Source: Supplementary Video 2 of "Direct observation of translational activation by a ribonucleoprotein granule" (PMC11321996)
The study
The authors image single nanos mRNAs in Drosophila eggs and early embryos, and ask where they are translated relative to germ granules, the RNA-protein granules of the posterior cytoplasm (germplasm), and how this is regulated. A SunTag epitope array is added to the start of the nanos coding sequence.

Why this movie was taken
It is part of the live imaging of the germplasm. Green is scFv-GFP, an antibody fragment that binds SunTag peptides; bright green foci are read as sites where suntag-nanos is being translated. Blue is Vasa (Vasa-mApple in the live-imaging methods), the germ granule marker. The methods describe mounting with the posterior pole against the coverslip, confocal Airyscan imaging with a 63x oil lens, and unfertilised eggs to reduce cytoplasmic movement; that this exact movie used such eggs, and which suntag-nanos construct, is not stated. Single merged panel, a small zoomed field. 15 frames, 30 s apart, printed clock 0 to 420 s. A white scale bar is drawn, but its length is not given.

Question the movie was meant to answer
How do the green foci and the blue granules move relative to each other over several minutes?

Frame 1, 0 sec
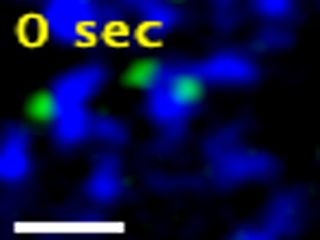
Germplasm at the posterior pole of a *Drosophila* egg stores maternal mRNAs in germ granules, RNA-protein condensates marked here by Vasa. From other work, *nanos* mRNA is repressed through its 3′UTR in the bulk cytoplasm, partly by Smaug, and escapes that repression in germplasm, so Nanos protein is made only where the abdomen and germline need it. A ribosome that has translated the SunTag array exposes peptides that scFv-GFP binds at once. An mRNA carrying several ribosomes, or a cluster of such mRNAs, therefore becomes a bright focus, whereas a finished, released protein should be much dimmer.

Three foci are bright now, and each touches Vasa: one lies against the flank of an elongated granule, one sits at the edge of a neighbouring granule, and one partly overlaps that same granule. Translation thus appears to be under way at or near granule surfaces, although overlap in one optical plane cannot separate surface from interior. Most granules carry no bright focus; they may lack tagged mRNA or hold it silent, and the mRNA itself is not labelled. The faint scFv specks may be released proteins or noise.

One frame cannot tell anchoring from a chance encounter. If polysomes are tethered, each focus should follow its granule over the coming minutes.

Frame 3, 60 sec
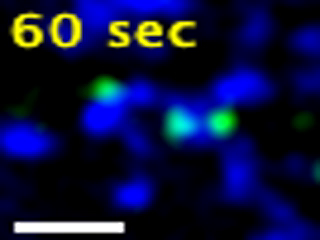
The polysomes stay with their granules while the germplasm shifts, as tethering predicts. The main jump comes between 30 and 60 s: all three foci travel about one and a half to two focus widths, and their granules go the same way. What appears to be the unpaired, focus-free granule nearby hardly moves, and the Vasa body beyond moves about half as far, so uniform drift does not explain the co-movement, although local flow could.

The first focus moves further than its elongated granule, and their contact changes: it lies on the flank at 0 and 30 s but on the upper edge at 60 s. The granule also changes from a bent rod to a rounder body with a smaller Vasa lobe beside it, so it probably turned or reshaped, although the focus could have slid along its surface.

The neighbouring granule keeps both its foci on opposite sides. One comes to overlap Vasa more strongly, while the other dims at 30 s and is bright again by 60 s. Reloading ribosomes that fast is unlikely, since bleached germplasm foci in another movie of this study regain only about a quarter or less of their signal in 30 s; this focus probably moved partly out of the optical section and back. A weak focus beside faint Vasa appears at the field's edge at 30 s and is cropped by 60 s. Identities are inferred across 30 s gaps.

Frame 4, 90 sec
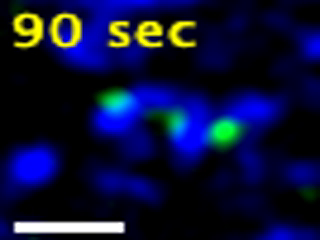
The polysomes keep their granule contacts while the granules move by different amounts, which further weakens shared drift as the whole explanation. The unpaired granule at one side and the Vasa body beyond the brightest focus shift considerably further than the three foci, yet each focus still touches Vasa. The first focus stays on the same edge of its rounded granule and now overlaps it more, so the change of contact side seen by 60 s has not continued.

On the neighbouring granule, one focus stays bright at the margin, lying as at 60 s between its granule and the Vasa body beyond, so its host is not certain. The opposite focus dims, overlaps Vasa less and gains a faint tail away from the granule. It has probably tilted or moved partly out of the optical section; ribosome run-off or a second, weaker polysome is possible. The faint specks near the unpaired granule are gone, as expected of transient released proteins or noise.

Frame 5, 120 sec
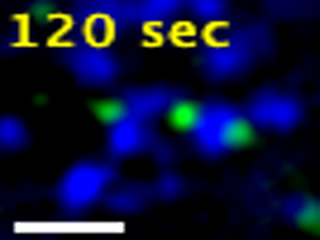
The neighbouring granule keeps both its polysomes on opposite sides as it shifts, and their brightness swaps: the focus that had dimmed is now the brightest, while its partner dims and overlaps Vasa more. Recovery within 30 s argues against ribosome run-off. The reciprocal change fits a granule tilting and carrying one polysome into the optical section as the other leaves it, though this is inferred. The Vasa body beyond the partner focus has moved away without it, so the central granule is now its likelier host.

The first focus tests tethering harder. It dims and loses most of its overlap as its granule moves a different way, leaving it barely touching the upper edge. A flexible mRNA could extend a polysome outward like this, but rotation or partial detachment would look similar.

Two more foci appear at opposite edges of the field, probably carried into view: one beside Vasa, the other, behind the clock, with little Vasa in plane. The unpaired granule has either moved more than its own width or been replaced by another.

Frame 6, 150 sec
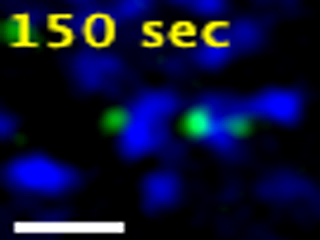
The first polysome keeps its granule contact, weakening the partial-detachment reading from 120 s. Its granule and focus both shift toward the central granule; Vasa again forms an elongated body, and the focus touches its flank, much as at the start. A flexible tether on a turning granule fits this return, though chance re-encounter is not excluded.

The central granule probably tilts or partly leaves the optical section: its Vasa signal weakens and narrows, while its two foci come about a quarter closer together. The brighter one overlaps Vasa more and the partner dims, so that dimming need not mean less translation. Faint Vasa now bridges to the granule beyond, making the partner's host uncertain again.

The large focus-free granule, if it is the same one, moves the opposite way and several times farther than the foci. It now lies almost where it was at 90 s, however, so it either swung out and back or a different granule was seen at 120 s; this is only weak evidence against uniform drift. The edge focus that lay beside Vasa has left the field or plane, while the one at the opposite edge remains, brighter and partly behind the clock, still without clear Vasa in plane.

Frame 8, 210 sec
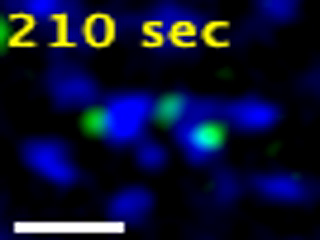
The central pair of polysomes changes orientation together: the line joining its two foci rotates by about 30° over the minute, while their spacing grows only modestly. Two attachment sites on one turning body could give that, but the Vasa between them does not turn to match. It is an inclined rod at 180 s; by 210 s it is a stronger lobe under the outer focus with a fainter arm reaching toward its partner. The host may be reshaping, or two granules may have been overlapping in projection. The outer focus is now the brightest and overlaps the strong lobe, apart from the Vasa body beyond, so that lobe is its likelier host. Its partner dims, so the reciprocal brightness pattern returns and again fits movement through the optical section better than switching of translation.

The first polysome keeps the same flank contact as its granule becomes more compact. Much of this motion is shared drift, but the large focus-free granule moves the other way. The focus at the field's edge persists, too cropped to judge its Vasa contact.

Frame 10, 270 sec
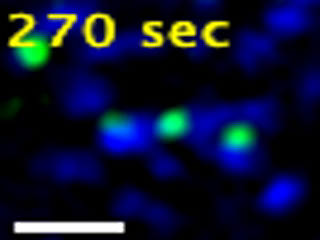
The central pair of polysomes moves apart while each stays beside Vasa. Their spacing grows by about a third in two steps, and the line joining them turns back by more than 20°. Both foci are bright together, ending the reciprocal pattern. A granule tilting until both polysomes lie in the optical section could lengthen the projected distance and brighten both. However, Vasa between them is faint and a stronger lobe lies under the outer focus, so stretching or two separating granules is equally plausible.

The first polysome holds its flank position at 240 s, then dims and shifts to the upper edge as its granule moves differently, gaining Vasa overlap. This repeats the earlier change of contact side, fitting granule rotation or a mobile tether.

The edge focus has drifted fully into view, bright but with only faint Vasa at its margin; its host may lie mostly out of plane, or it may be weakly associated.

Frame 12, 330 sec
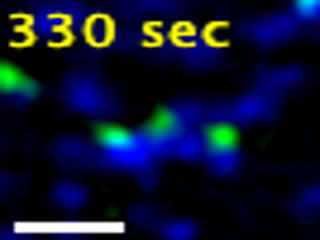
The outer polysome stays beside a Vasa lobe of its own, but whether it is tethered there remains open. The wide spacing of the central pair barely changes, so the earlier separation was not a brief tilt, and the Vasa lobe beneath the outer focus shifts inward with it on the same side. The central polysome and the Vasa body beyond shift inward too, so local flow could carry all of them; only a different focus-free granule, farther out on that side, moves outward. The geometry favours two granules over one stretched host, though the focus only just touches its lobe at 300 s.

The central polysome dims, and Vasa now lies along its lower edge. The first granule approaches until their Vasa signals run together, leaving its host ambiguous; contact need not mean fusion.

The first polysome brightens again by 300 s, again too fast to suit reloading of ribosomes. It stays on the upper edge while its granule reshapes, then elongates outward, as a flexible polysome might.

The edge focus overlaps Vasa at 300 s and along its tail at 330 s, making weak association less likely. A Vasa-overlapping focus appears at the opposite corner, probably carried into view.

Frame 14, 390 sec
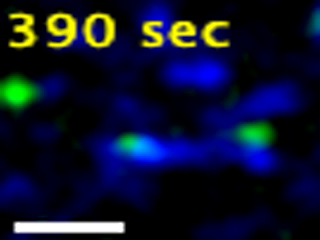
The outer polysome and the Vasa lobe beneath it travel together by about one focus width. The lobe leads at 360 s, opening a slight gap, and the focus catches up by 390 s, as a loose tether would allow. This supports the two-granule reading, although the Vasa body beyond moves much the same way, so local flow contributes.

The central polysome dims further at 360 s, and by 390 s only a faint speck lies near its former place. Progressive dimming could mean ribosome run-off without reloading, unlike the earlier recoveries, but departure from the optical section is equally possible. On the first granule, the polysome that was dim and drawn out at 360 s is brighter and more compact at 390 s: a single elongated scFv signal, one end at the granule's edge and the other running over strong Vasa. It is probably the first polysome, although the central one could have joined it, and identities here are uncertain.

The edge focus stays bright while faint Vasa remains at its side, so its association is still weakly supported. A two-lobed Vasa granule strengthens nearby without a bright focus, consistent with silent or absent tagged mRNA.

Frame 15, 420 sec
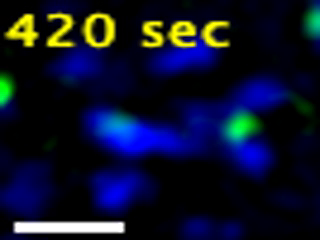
The germplasm mostly moves as one over this last interval: granules and polysomes shift in broadly the same direction, so their co-movement now says little about tethering. The outer polysome stays bright and keeps contact with its Vasa lobe, but moves somewhat further than the lobe. It lies between that lobe and the Vasa body beyond, with its margin reaching both, so its host is less certain than at 390 s.

On the first granule, the elongated scFv signal becomes a rounder, dimmer patch lying more fully over Vasa. The polysome may have tilted or moved partly out of the optical section as the granule turned; ribosome run-off is also possible. The central polysome does not recover. The edge focus is drifting out of view, and several Vasa granules still lack a bright focus.

Over seven minutes, polysomes mostly persist at granule margins while their contact sides change. This supports lasting but flexible association, without showing how the mRNA is anchored.

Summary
Germplasm supports local Nanos synthesis: from other work, *nanos* mRNA is repressed in bulk cytoplasm but escapes repression in germplasm [PMC7196074]. scFv-GFP binds SunTag peptides emerging from ribosomes, so bright foci are probably polysomes on one mRNA or a small cluster.

At 0 s three polysomes touch Vasa granules. Through 210 s they keep near or direct contact while granules turn, reshape and drift by different amounts; the first polysome barely touches its granule at 120 s but regains flank contact by 150 s. Foci dim and recover within 30 s, which fits movement through the optical section better than ribosomes reloading: bleached germplasm foci in another movie of this study need about a minute or more to regain half their signal. Between 210 and 270 s the central pair separates, and by 330 s the outer polysome lies beside its own Vasa lobe. The central polysome dims from 300 s and is lost by 390 s without recovery. At 420 s one bright outer polysome still touches Vasa, and a dim scFv patch, probably the first polysome, overlaps the first granule; hosts and identities are partly inferred. Other foci pass through the edges of the field.

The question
Partly answered. Foci and granules mostly move together, with foci at or overlapping granule margins rather than crossing freely between granules. The strongest evidence is 30 to 90 s: foci and their granules jump together while a nearby focus-free granule hardly moves, then that granule shifts further than the foci do. From 330 to 390 s the outer focus travels with its Vasa lobe, but the Vasa body beyond moves similarly. The association is flexible: contact side changes at 60, 150 and 270 s, and a slight gap opens at 360 s, then closes. Vasa is crowded enough that a random point in this field would seem to touch it roughly half the time, whereas the three foci touch it in nearly every frame; persistence therefore counts for more than any single contact. Shared drift (especially at 420 s), 30 s sampling and a single optical plane leave hosts uncertain. Lasting association is supported, but its mechanism and surface versus interior position are not resolved.

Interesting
1. The first polysome switches between its granule's flank and upper edge. The granule may rotate, or part of the mRNA may be anchored while its translated region swings outward. Confidence: moderate that contact changes, low on cause. Test: fast 3D imaging with a second granule label, plus two-colour labelling of the 5′ and 3′ ends.

2. Many Vasa granules carry no bright focus while in view. They may lack tagged *nanos* or hold it silent, so granules could differ in translational activity. Confidence: high for the absence in this plane, low on meaning. Test: combine SunTag detection with smFISH for *suntag-nanos* in 3D, counting translating and silent mRNAs per granule.

3. The central focus fades between 270 and 390 s as Vasa signals run together beside it. Translation may have stopped, the polysome may have left focus, or granules may exchange mRNA on contact. Confidence: low. Test: track mRNA and scFv together in z-stacks, with puromycin to calibrate loss of foci, and photoconvert Vasa to test mixing.

